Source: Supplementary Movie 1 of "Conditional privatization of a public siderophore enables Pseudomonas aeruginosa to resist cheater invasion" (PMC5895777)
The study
The authors image the bacterium Pseudomonas aeruginosa and ask how it handles pyoverdine, an iron-scavenging siderophore that it makes and can secrete, under environmental stresses such as violet light or antibiotics.

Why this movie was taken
It is part of the first, basic description of single cells exposed to light stress. The cells appear to be wild type (from the matching figure; the movie caption does not say). They are illuminated with a 405 nm violet laser, probably at 6.00 mW per square cm (the value is missing from the movie caption and taken from the matching figure). Single panel: bright field in gray, overlaid with spinning-disc confocal fluorescence in blue. Blue is pyoverdine's own fluorescence, with no added dye. Cells were grown in a flow cell in minimal medium at 30 °C. The movie covers about 4 min in 17 frames, so about 15 s apart if evenly spaced; the red text at top left appears to be a clock. Scale bar 2 µm.

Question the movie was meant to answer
Does the pyoverdine signal in the cells change during violet illumination, and if so, when and where in the cell?

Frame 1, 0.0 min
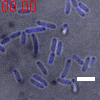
These are Pseudomonas aeruginosa rods on a flow-cell surface, and the system being probed is how they handle their iron scavenger, pyoverdine. From other work, large peptide synthetases build a non-fluorescent precursor in the cytoplasm, an exporter that is most likely PvdE moves it across the inner membrane, and periplasmic enzymes complete the fluorescent chromophore (PMC6206403). Efflux pumps, PvdRT-OpmQ among them, then secrete it. Outside, it binds Fe3+, which quenches its fluorescence, and the receptor FpvA brings the complex back into the periplasm, where iron is removed and the siderophore can be recycled. The cell's signal therefore reports mature, iron-free pyoverdine, set by the balance of synthesis, secretion, uptake and iron loading. Violet light at 405 nm is the stress here, probably acting through porphyrin-sensitized reactive oxygen species, and it also lies near pyoverdine's excitation peak.

At the start, most cells hold little pyoverdine. Signal within the rods is weak and grainy but clearly above the medium, with no consistent enrichment at poles, midcell or envelope. The cells are already unequal: one long rod at the upper left carries at least twice the signal of the long rod lying just below it. The rods are intact, and several lie end to end or side by side, as expected of a growing population with recent divisions. This is the baseline for any redistribution or accumulation.

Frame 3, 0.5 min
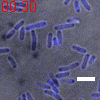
The cells' pyoverdine pool is already rising after 30 s of violet light. Across the rods, mature pyoverdine, or at least fluorescence in its channel, now stands about 60% higher above the medium than at the start; most of that gain comes between 15 and 30 s, while the medium is unchanged. The signal is still weak and grainy in any one cell, so the rise is seen best across the population, and no pole or envelope stands out. So early a change fits altered handling of molecules already made, such as slower secretion, better than new gene expression, though light-induced autofluorescence could also contribute.

The cells keep crawling over the surface meanwhile. A long rod in the upper part of the group travels roughly 2 µm. In the trio near the centre, the trailing cell comes up between its two neighbours by 30 s. Growth is far too slow for this, and neighbours move in different directions, so flow alone does not explain it. The likely motor is twitching, in which type IV pili extend, attach and retract, although the pili are not visible here. The rod with one very bright end, probably tilted up from the surface and attached by a pole, also changes its tilt. Continued crawling suggests the cells are still energised.

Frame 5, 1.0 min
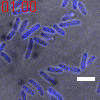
The cells' mature pyoverdine keeps climbing at a steady pace. By 1 min the average signal above the medium is about half again what it was at 30 s and more than twice that at the start, with 45 s in between, while the medium does not change. The long rod at the upper left is among the brightest, and the long rod lying against its lower side has hardly gained since 30 s, so the cells respond unequally. Signal stays grainy along the cell bodies, with no consistent polar or envelope enrichment. A minute is too short for new gene expression to explain this; slower secretion, faster chromophore maturation or loss of quenching iron are possible, as is light-induced autofluorescence. Tilt and focus change single cells, but cannot raise so many flat-lying rods together.

Surface motility persists: the central trio has separated and its rods have swung round by a large angle, consistent with twitching. The long rod at lower right now bends at its midcell constriction, probably a late division site acting as a hinge. Violet light has therefore not yet stopped movement.

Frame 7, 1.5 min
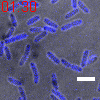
The cells go on accumulating mature pyoverdine, with no slowing over these 30 s: the average signal rises by about another third and reaches three times its starting level. The rod that was dim at 1 min has gained some signal but still lags, the short bright rod in the central group fills, and the long cell stays among the brightest. Because that short rod swings and slides as it brightens, focus could contribute in that one cell. Signal remains distributed along the cell bodies, without consistent polar or envelope enrichment, so the pool is not visibly concentrating in one place. Speckle in the medium changes little, but dilution could hide secretion. Reduced efflux would fit, as would unquenching or light-induced autofluorescence.

Surface motility continues without an obvious slowdown. The long bright rod moves almost 2 µm, mostly lengthwise, toward the cells at the left, while a lower rod travels a similar distance in another direction. This still favours pilus-driven crawling, and implies that violet light has not yet exhausted the cells' energy supply.

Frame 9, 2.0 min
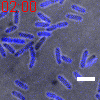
One cell has abruptly lost more than half of its fluorescent pyoverdine, while its neighbours keep theirs. The rod just below the short bright cell in the central group still carries grainy signal along its length at 1:45, close to the average cell, but by 2:00 it is dim from end to end. Its outline stays sharp and rod-shaped, which argues against lysis or a focus change, and general bleaching would dim its neighbours too. Probably its envelope suddenly became permeable, or efflux opened, releasing the pool; quenching by iron is less likely but not excluded. No plume appears around it, though a small molecule would disperse well within 15 s. Elsewhere the long cell at left and the short bright rod stay loaded, and the population average gains again by 1:45 and holds at 2:00, so accumulation still dominates.

The bent pair at lower right has come apart into two short daughters by 1:45, supporting the late-division reading. Separation probably needed only the last wall link to break, perhaps helped by pulling. Other rods keep crawling.

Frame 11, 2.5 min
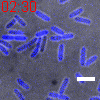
The cell that lost its pyoverdine stays dim for the full 30 s, at about the level it fell to, while the cells around it keep loading and the population average rises by about another quarter. This persistence weakens the idea of brief quenching or a focus artefact, and favours lasting release through a leaky envelope or sustained efflux. The cell remains a sharp, intact rod, so it has not visibly lysed. It pivots about its upper end, but its neighbours could be pushing it, so movement does not prove it is still energised.

The short rod above it and the upright central rod now carry fuller signal along their bodies, with no consistent polar or envelope focus. The brightest cells are reaching the top of the display range, so their further loading, and any fine pattern inside them, is partly hidden. Accumulation continues in other cells after one has emptied, so the loss belongs to that cell and is not a change across the whole field.

The long bright cell shows a clearer midcell constriction, with similar signal in both halves. The upright rod's small neighbour is gone by 2:30, probably detached from the surface. Other cells still swing and crawl.

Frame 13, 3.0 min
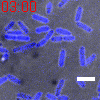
Most cells keep loading pyoverdine; the average rises further although a growing share of each cell is at the top of the display range, which hides part of the gain. The middle rod of the central fan was patchy at 2:30 and carries fuller signal along both halves by 3:00 as it swings out and shows a midcell constriction. Its longer neighbour, the slow loader since the first minute, also gains but stays grainier, so loading remains unequal. No pole stands out, and no second cell clearly empties.

The dim rod stops lying flat. At 2:45 a very bright spot sits where it was, probably the same cell standing on one pole and refracting light end-on, and by 3:00 it has gone, presumably detached. Its loss of signal therefore cannot be followed further. Because it lay flat and sharply outlined while it was dim, lifting does not easily explain the dimming, so leakage or efflux remains the better reading. Detachment could reflect stress or ordinary pilus-driven upright behaviour: another rod at the left edge now shows a similar bright end while retaining signal. Other rods still pivot and crawl.

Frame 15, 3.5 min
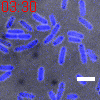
Most cells keep retaining pyoverdine, and the laggards still gain. The average creeps up only slightly, but nearly half of the cell area is now at the top of the display range, so the apparent slowing cannot be taken as the cells being full. The long rod below the bright constricted cell at left is still patchy at 3:15 but has fuller signal at 3:30, mainly in one half; since it also bends, focus may contribute. No cell clearly empties, and no pole stands out, so retention remains the rule and release has not spread.

A constricted pair lying just beyond the central fan is still joined at 3:15. By 3:30 it has come apart, one daughter swinging away toward the fan while the other lies alongside the neighbouring rod. Both stay bright, so each inherits part of the pool, and separation does not visibly spill it, although a small loss would be hidden at this brightness. Pulling by pili could have broken the last wall link, since nearby rods also shift by a micrometre or more. The fan's own constricted rod remains joined.

The paler cell at right blurs at 3:15, then lies down on a new axis, so its low signal partly reflects tilt. Motility therefore persists under violet light.

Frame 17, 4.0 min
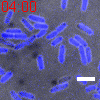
By 4 min the population is holding far more mature pyoverdine than at the start, at least five times as much signal above the medium, and nearly empty cells remain the exception. The average no longer rises after 3:30, but about half of the cell area is at the top of the display range, so further loading would not show. Next to the long rod near the lower edge lies a short rod with almost no signal, about a fifth of that in the rod touching it. At 3:45 a short, partly tilted cell about 2 µm away was still loaded. If this is the same cell, it lost its pool within 15 s, like the cell that dimmed at 2:00, which would support abrupt release through a leaky envelope or sudden efflux. The long rod swung round at the same time, so the dim rod could also be a newcomer that arrived already empty.

Elsewhere signal fills whole cell bodies without polar foci; an envelope rim could not be seen at this brightness. The paler cell at right now lies flat beside its neighbour and is well loaded, so its paleness was largely tilt. The freed daughters hardly travel, by 0.2 to 0.3 µm, though one turns. Other rods pivot and shift, so pilus-driven motility probably continues.

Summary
Other work shows that *P. aeruginosa* completes fluorescent pyoverdine in the periplasm, secretes it through PvdRT-OpmQ and other routes, and recovers the iron-loaded form through FpvA (PMC6206403). Iron quenches it, so the signal reflects mature, iron-free pyoverdine. At 0:00 most rods hold a weak, grainy signal, one long rod already more. The population average above the medium then climbs almost steadily: about 1.6 times its start by 0:30, 2.4 times by 1:00, nearly 4 times by 2:00 and about 5 times by 3:00. It levels off from 3:30, but about half of the cell area is by then at the top of the display range, so the true rise is larger and the plateau is not reliable. The medium gains only slightly, late. The cells thus seem to shift toward retaining pyoverdine, at different rates. Reduced secretion, faster maturation or loss of quenching iron could each produce this; new synthesis of the pathway seems too slow for the earliest rise. Exceptions are one rod that lost more than half its signal between 1:45 and 2:00 and was probably lost from the surface by 3:00, and a nearly empty rod at 4:00. Cells crawl or pivot throughout, probably by type IV pili, and two constricted pairs come apart (by 1:45 and 3:30).

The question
Partly answered. The pyoverdine-channel signal rises during violet illumination, is clear across the population by 0:30 and keeps rising until at least 3:00. It occurs in many flat-lying cells, which tilt or focus cannot explain. A companion movie of light-stressed cells carrying a reactive-oxygen dye shows a similar rise of the same channel over about 2 to 3 min. Where in the cell is not resolved: signal runs along cell bodies without polar foci, and no envelope rim stands out before the display saturates, but saturation hides fine pattern later and this image cannot separate periplasm from cytoplasm. In other work *P. fluorescens* spreads pyoverdine evenly in the periplasm while dividing and gathers it at the poles when growth stops (PMC10873284), so the lack of foci is compatible with a periplasmic pool. Cause is also open: this movie has no unilluminated or pyoverdine-deficient control, so violet dependence, and light-induced autofluorescence, remain untested. Secretion is not measured, because released pyoverdine would be diluted.

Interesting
First, rare rods are dim or nearly empty among loaded neighbours (2:00, 4:00). They may have lost envelope integrity or opened efflux. The first stayed flat and sharply outlined while dim, which supports real loss; the second may be a newcomer. In the companion movie a rod also loses its dye signal within about 20 s while keeping its outline, though only near 7 min. Propidium iodide with faster imaging, in wild type and efflux mutants, would test this.

Second, cells load unequally: the long upper-left rod leads from 0:00 onward, while the rod lying against it at 1:00 lags for most of the movie. The apparent convergence by 4:00 is partly the display limit. Differences in efflux capacity, iron stores or stress sensitivity could explain this. I am confident of the variation, less of its source. Tracking single cells unsaturated, with an iron-responsive or PvdRT-OpmQ reporter, would help.

Third, movement and separation of already constricted pairs continue under violet light, suggesting that cells remain energised while accumulating pyoverdine. In the companion movie the oxidative dye brightens only from about 3:20, after pyoverdine has risen, so accumulation may come early in the stress, or the dye may simply respond late. I am confident of the movement, moderately of pili as its motor. A *pilA* mutant and a membrane-potential dye would test both.

